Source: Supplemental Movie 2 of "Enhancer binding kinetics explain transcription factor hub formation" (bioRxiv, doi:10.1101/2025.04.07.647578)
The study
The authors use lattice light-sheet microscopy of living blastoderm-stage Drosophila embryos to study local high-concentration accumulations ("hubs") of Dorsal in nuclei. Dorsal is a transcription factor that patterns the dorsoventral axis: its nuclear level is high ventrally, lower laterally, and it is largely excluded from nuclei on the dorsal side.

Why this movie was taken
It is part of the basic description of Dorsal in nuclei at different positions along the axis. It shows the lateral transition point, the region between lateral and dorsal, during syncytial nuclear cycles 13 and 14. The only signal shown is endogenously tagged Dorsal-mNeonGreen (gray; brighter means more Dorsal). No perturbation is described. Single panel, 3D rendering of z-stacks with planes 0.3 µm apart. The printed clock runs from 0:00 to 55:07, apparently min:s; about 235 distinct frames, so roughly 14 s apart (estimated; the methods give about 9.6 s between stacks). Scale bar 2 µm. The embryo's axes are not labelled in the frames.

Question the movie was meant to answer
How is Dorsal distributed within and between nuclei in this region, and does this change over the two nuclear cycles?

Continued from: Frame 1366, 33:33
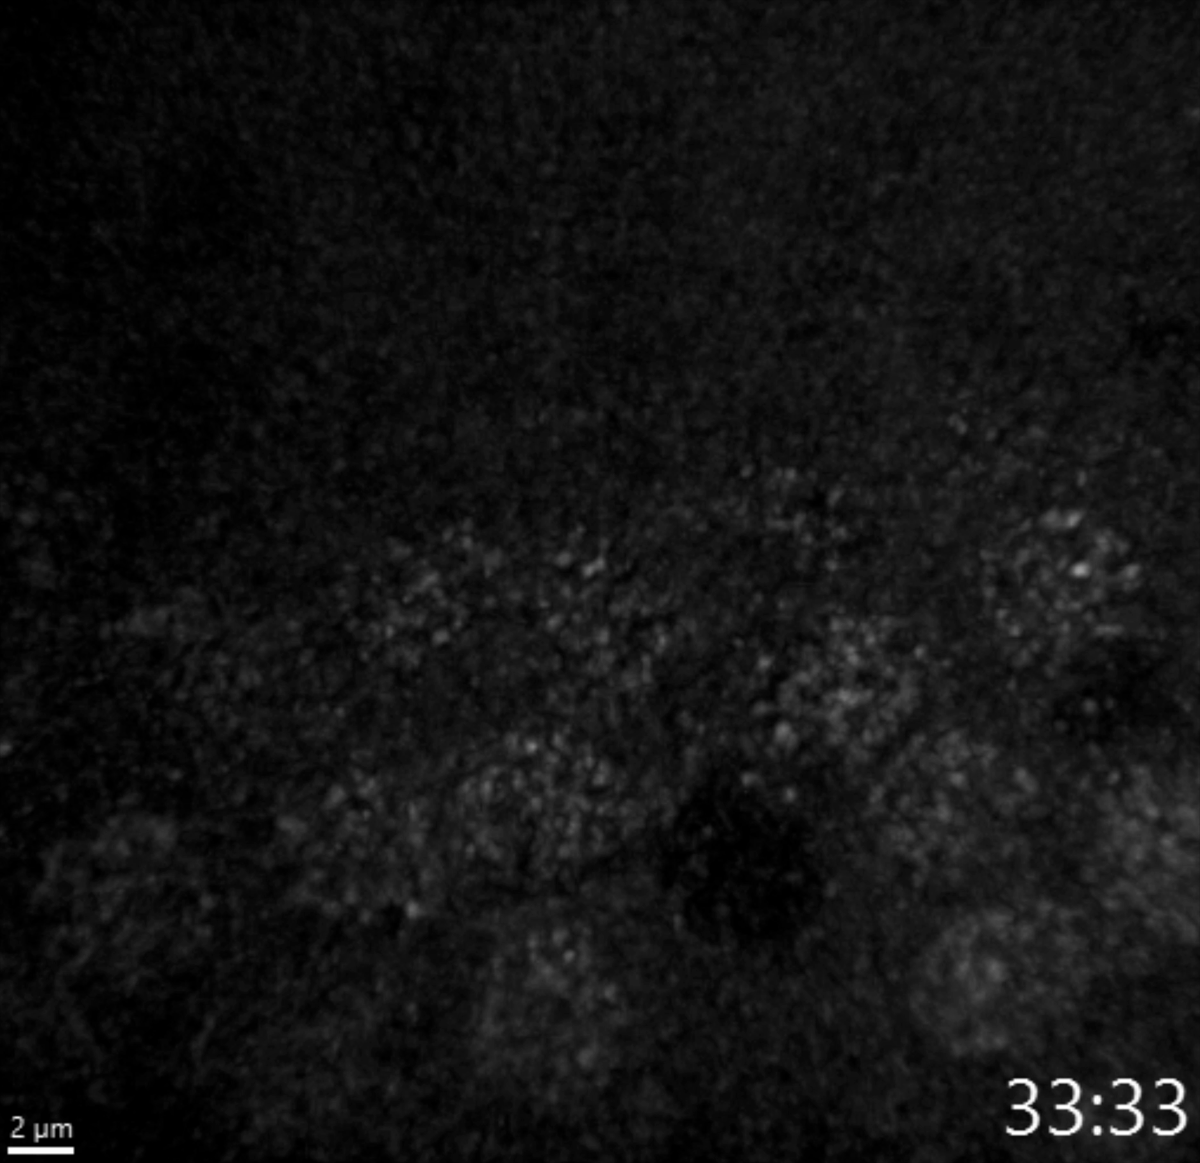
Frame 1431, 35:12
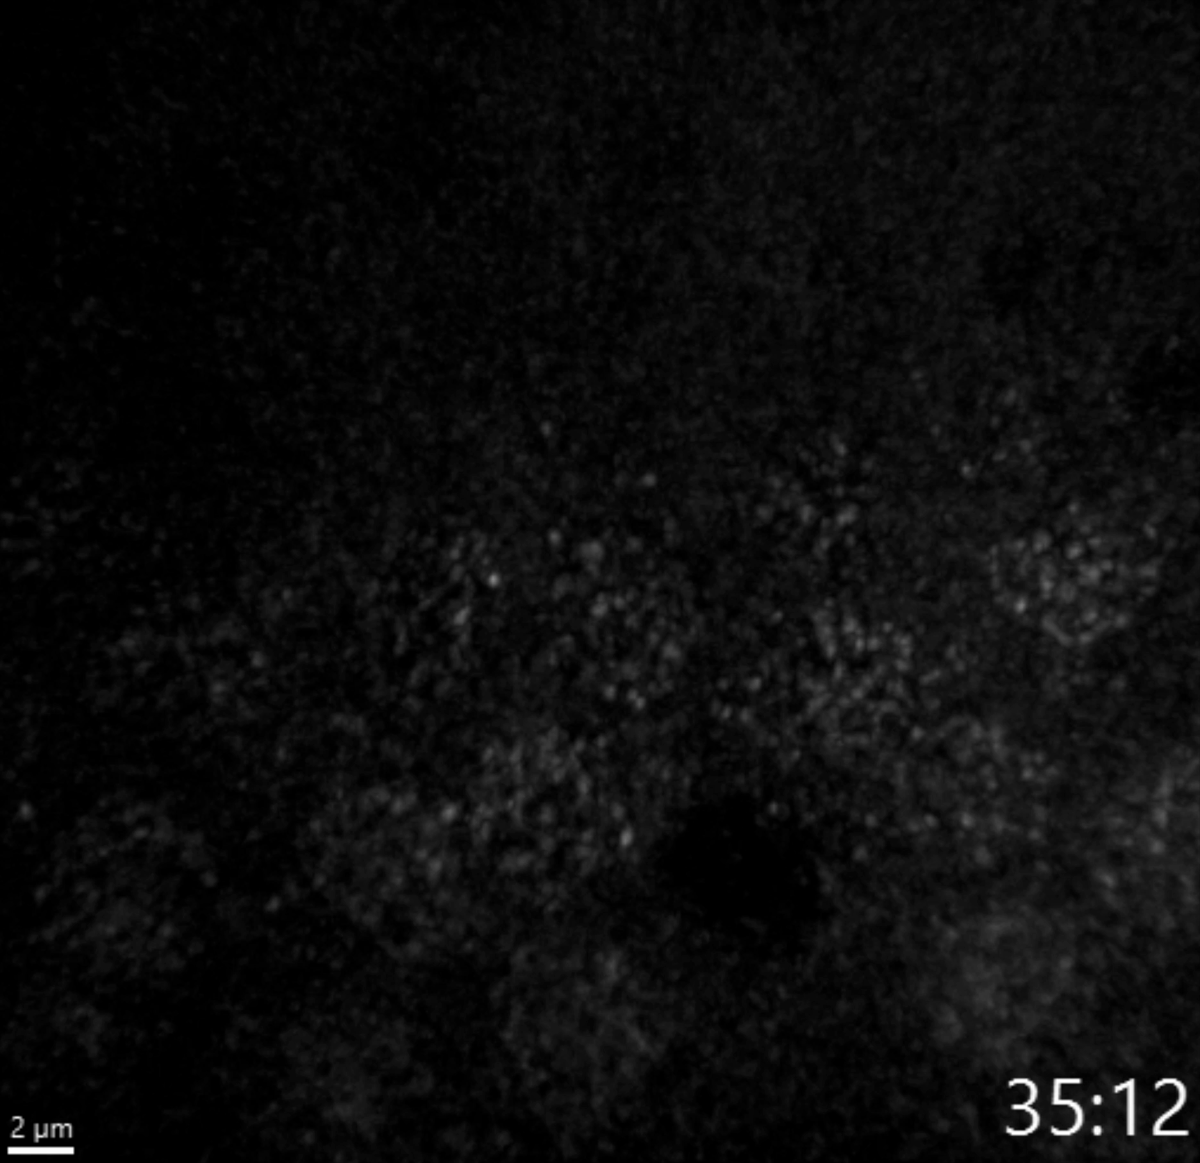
The Dorsal-poor body in the second row is stable and still clearing, while its neighbours keep their Dorsal. It stays about 5 µm wide in the same place, and its few inner specks become scarce, leaving it almost featureless by 35:12. Sinking of the nucleus alone now looks less likely: Dorsal-containing cytoplasm should fill the gap, so something there must exclude the protein. The depleted cycle 13 nuclei kept specks, so a yolk body fits slightly better than a nucleus that has exported its Dorsal, although overall dimming could hide weak specks.

The upper nuclei remain speckled, and one at the right, about 5 µm wide, still shows a clear outline. The lowest nuclei instead blur into haze. Weakening Toll signalling should empty the upper ones first, so this order points to a depth change. Speck patterns keep changing; they match at 34:39 and 34:50, but so does the background, so that pair does not measure hub lifetime.

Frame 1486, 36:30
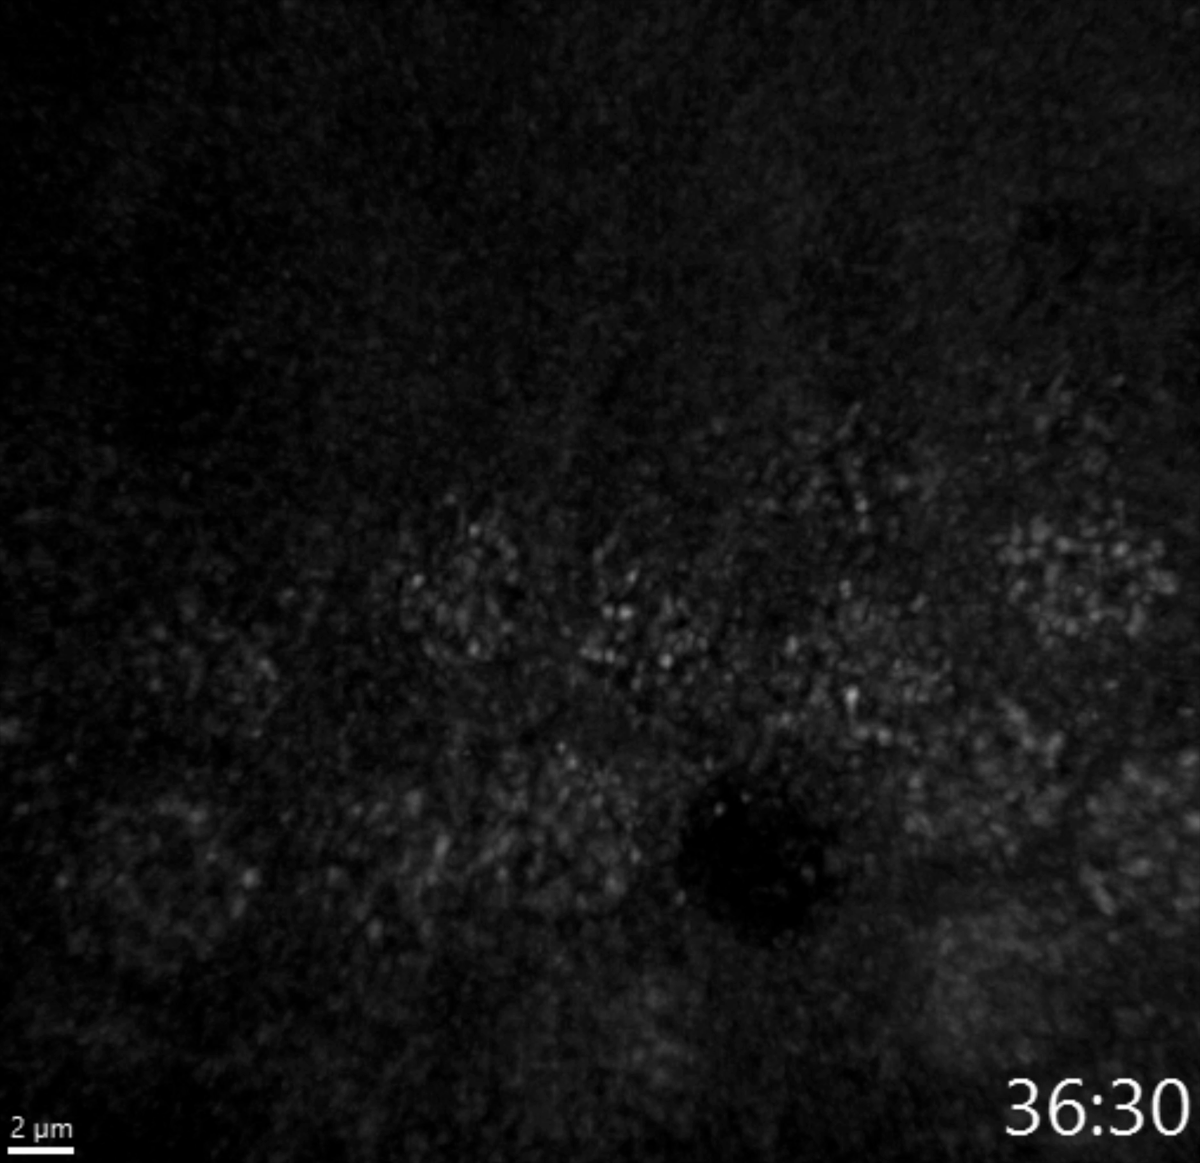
The cycle 14 nuclei hold their modest Dorsal pool through this interval, with no sustained filling or emptying. The nucleus at the right stays about 5 µm wide and speckled, several margin nuclei stand apart again by 36:30, and a nucleus near the lower left regains a rounded outline. This recovery favours depth changes over lasting Dorsal loss as the cause of the earlier blurring, although slow exchange across the envelope could continue unseen.

Dorsal's brightest accumulations keep turning over. Beside the margin nucleus above the Dorsal-poor body, a standout spot at 36:08 is gone by 36:19, and another at 36:30 lies about 2 µm away, although the body hardly moves. Short-lived clustering fits, but movement in depth could also hide a spot.

The Dorsal-poor body remains about 5 µm wide. Faint specks recur over it, so their scarcity at 35:12 was weaker evidence for yolk than I suggested; a depleted nucleus remains possible.

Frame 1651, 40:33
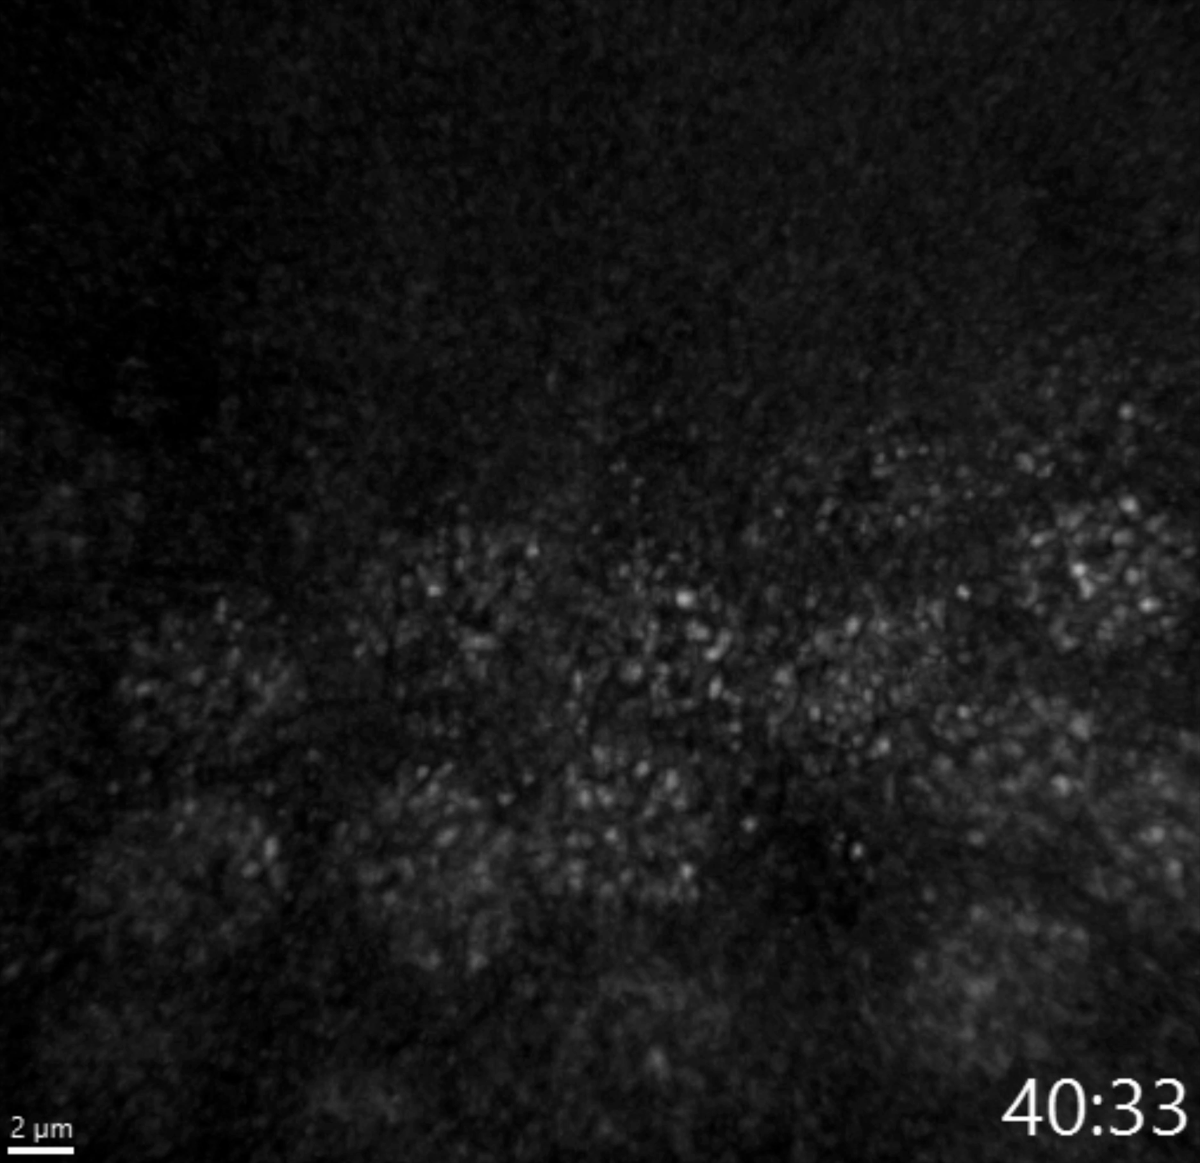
The cycle 14 nuclei keep their speckled Dorsal pool, while the Dorsal-poor body leaves the imaged volume or is replaced by cytoplasm. It narrows from nearly 5 µm at 36:30 to about 4 µm by 39:16, then blurs within about half a minute, leaving only a faint depression with a few specks at 40:33. A depleted nucleus importing Dorsal again should brighten within its outline; here the outline shrinks and no filled nucleus follows. A rounded body moving in depth, probably yolk or a sinking nucleus, fits better. The nucleus on its left shifts about 2 µm the same way, so local cytoplasmic movement may contribute.

Second-row nuclei to the left regain rounded outlines by 39:49 and 40:33, further weakening the idea of lasting Dorsal loss. Dorsal's standout spots remain scattered through the margin and right-hand nuclei, but none can be followed between views 33 to 45 s apart, so clustering persists while hub lifetime stays unmeasured.

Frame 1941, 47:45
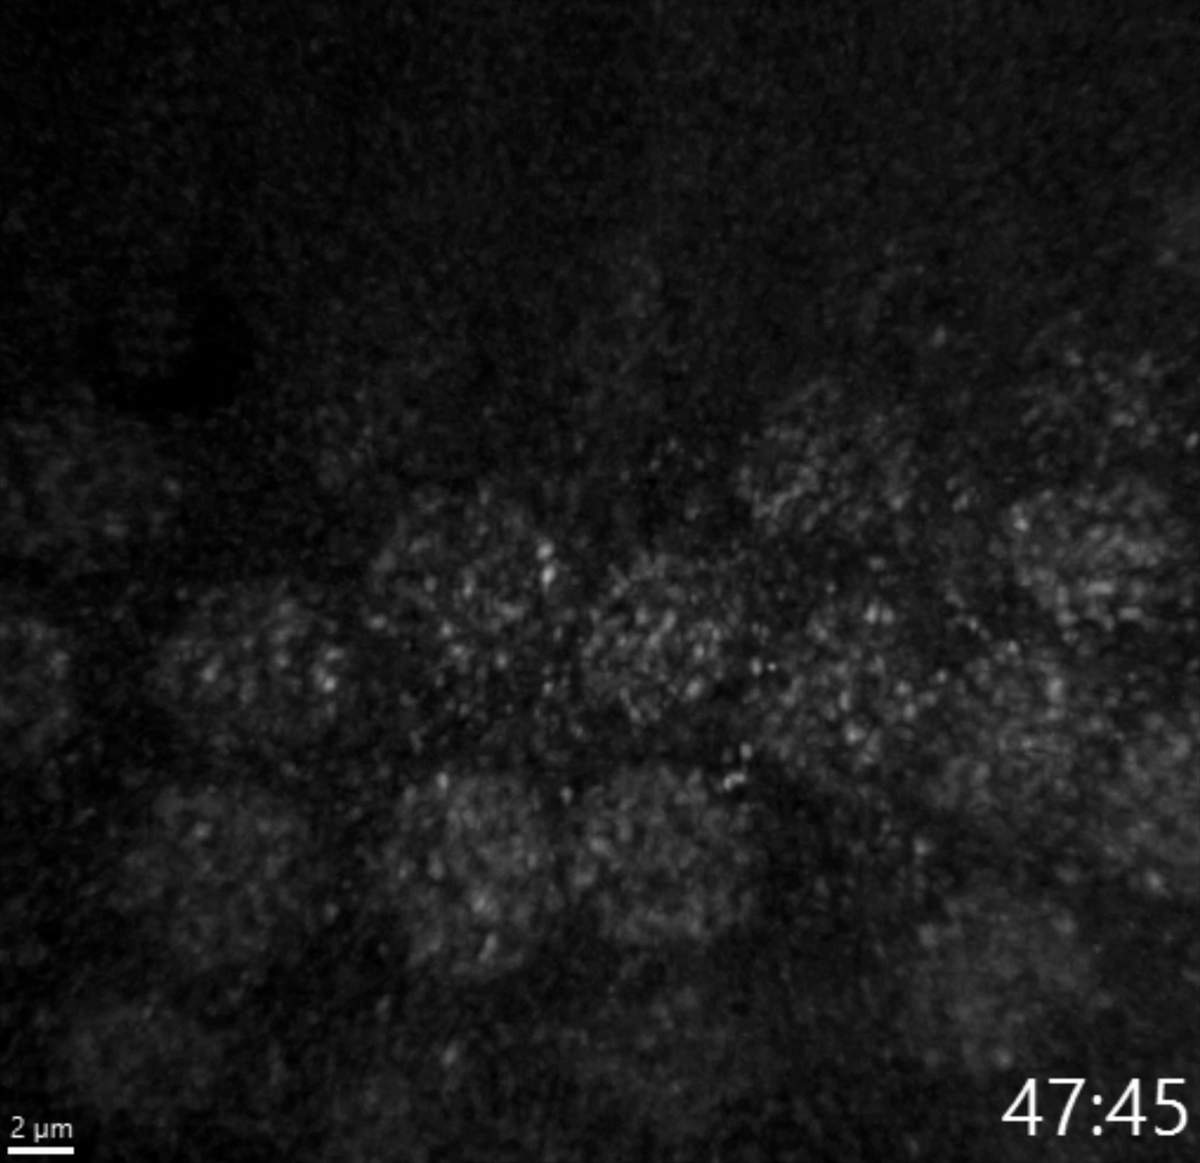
The cycle 14 nuclei gain a little Dorsal, and the filled zone begins to reach farther up. Second-row nuclei regain rounded, more evenly filled outlines, sustained from about 44:03, and are about an eighth brighter by 47:21 than at 40:33. The cytoplasm between them does not darken and the nucleus-free cytoplasm farther up stays level, so modest net import fits better than a general brightening. Nuclear Dorsal is known to build up during interphase in more ventral nuclei (PMC4400154); nuclei reaching farther into the imaged volume could give a similar result. Farther up, loose specks resolve into a rounded nucleus about 5 µm wide by 47:45, and beyond it faint rounded nuclei emerge, up to about 1.4–1.6 times as bright as their surroundings, where none was resolved at 40:33.

The Dorsal-poor body had not yet gone at 40:33: a dark area is still there at 41:40 and fades by 42:57. No filled nucleus returns to that place through 47:45, which favours a nucleus lost or displaced inward over yolk passing in front of one.

Speckling persists in the margin nuclei, but several of the brightest spots at 44:03 and 47:45 lie between nuclei or at their rims. These may be cytoplasmic particles, so brightness alone does not define a hub.

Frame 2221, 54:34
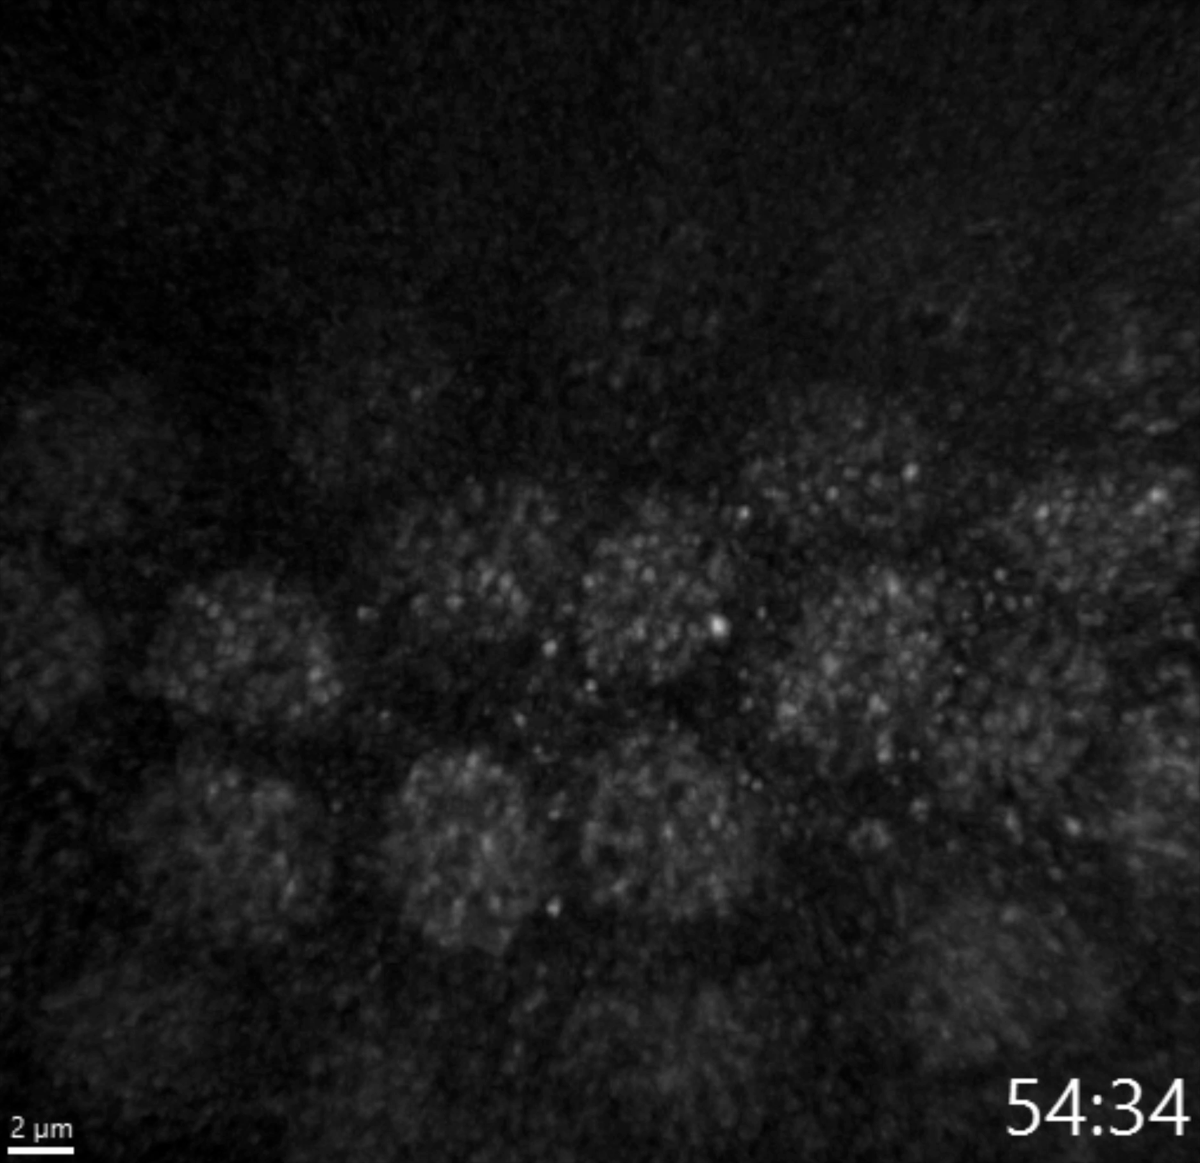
The cycle 14 nuclei in the middle and second rows keep their Dorsal with no sustained rise or fall, so import and export appear near balance there for these seven minutes. They remain rounded and about 5 to 6 µm wide, with a brightness near three times that of the gaps between them. Farther up the change continues: nuclei that were unresolved early in cycle 14 are now faint but rounded, about 1.5 to 1.9 times as bright as their surroundings by 54:14. The gradient therefore holds, but it now falls off through weakly filled nuclei, not through depleted ones. Slow import near the dorsal limit would do this; nuclei lengthening or shifting into the imaged depth could also contribute. No filled nucleus appears in the gap between rows left by the Dorsal-poor body, still consistent with a lost or displaced nucleus.

Within nuclei, Dorsal remains a fine mesh of specks and dark gaps. In the right middle nucleus, a standout spot at 48:51 is gone by 49:57, but one near its lower edge occupies a similar place at 52:21 and 53:16. That may be a longer-lived hub, a site where hubs re-form, or coincidence.

By 54:34 many compact spots lie between nuclei, and the brightest sits at a nuclear rim. They are probably cytoplasmic particles, strengthening the caution about calling every bright spot a hub.

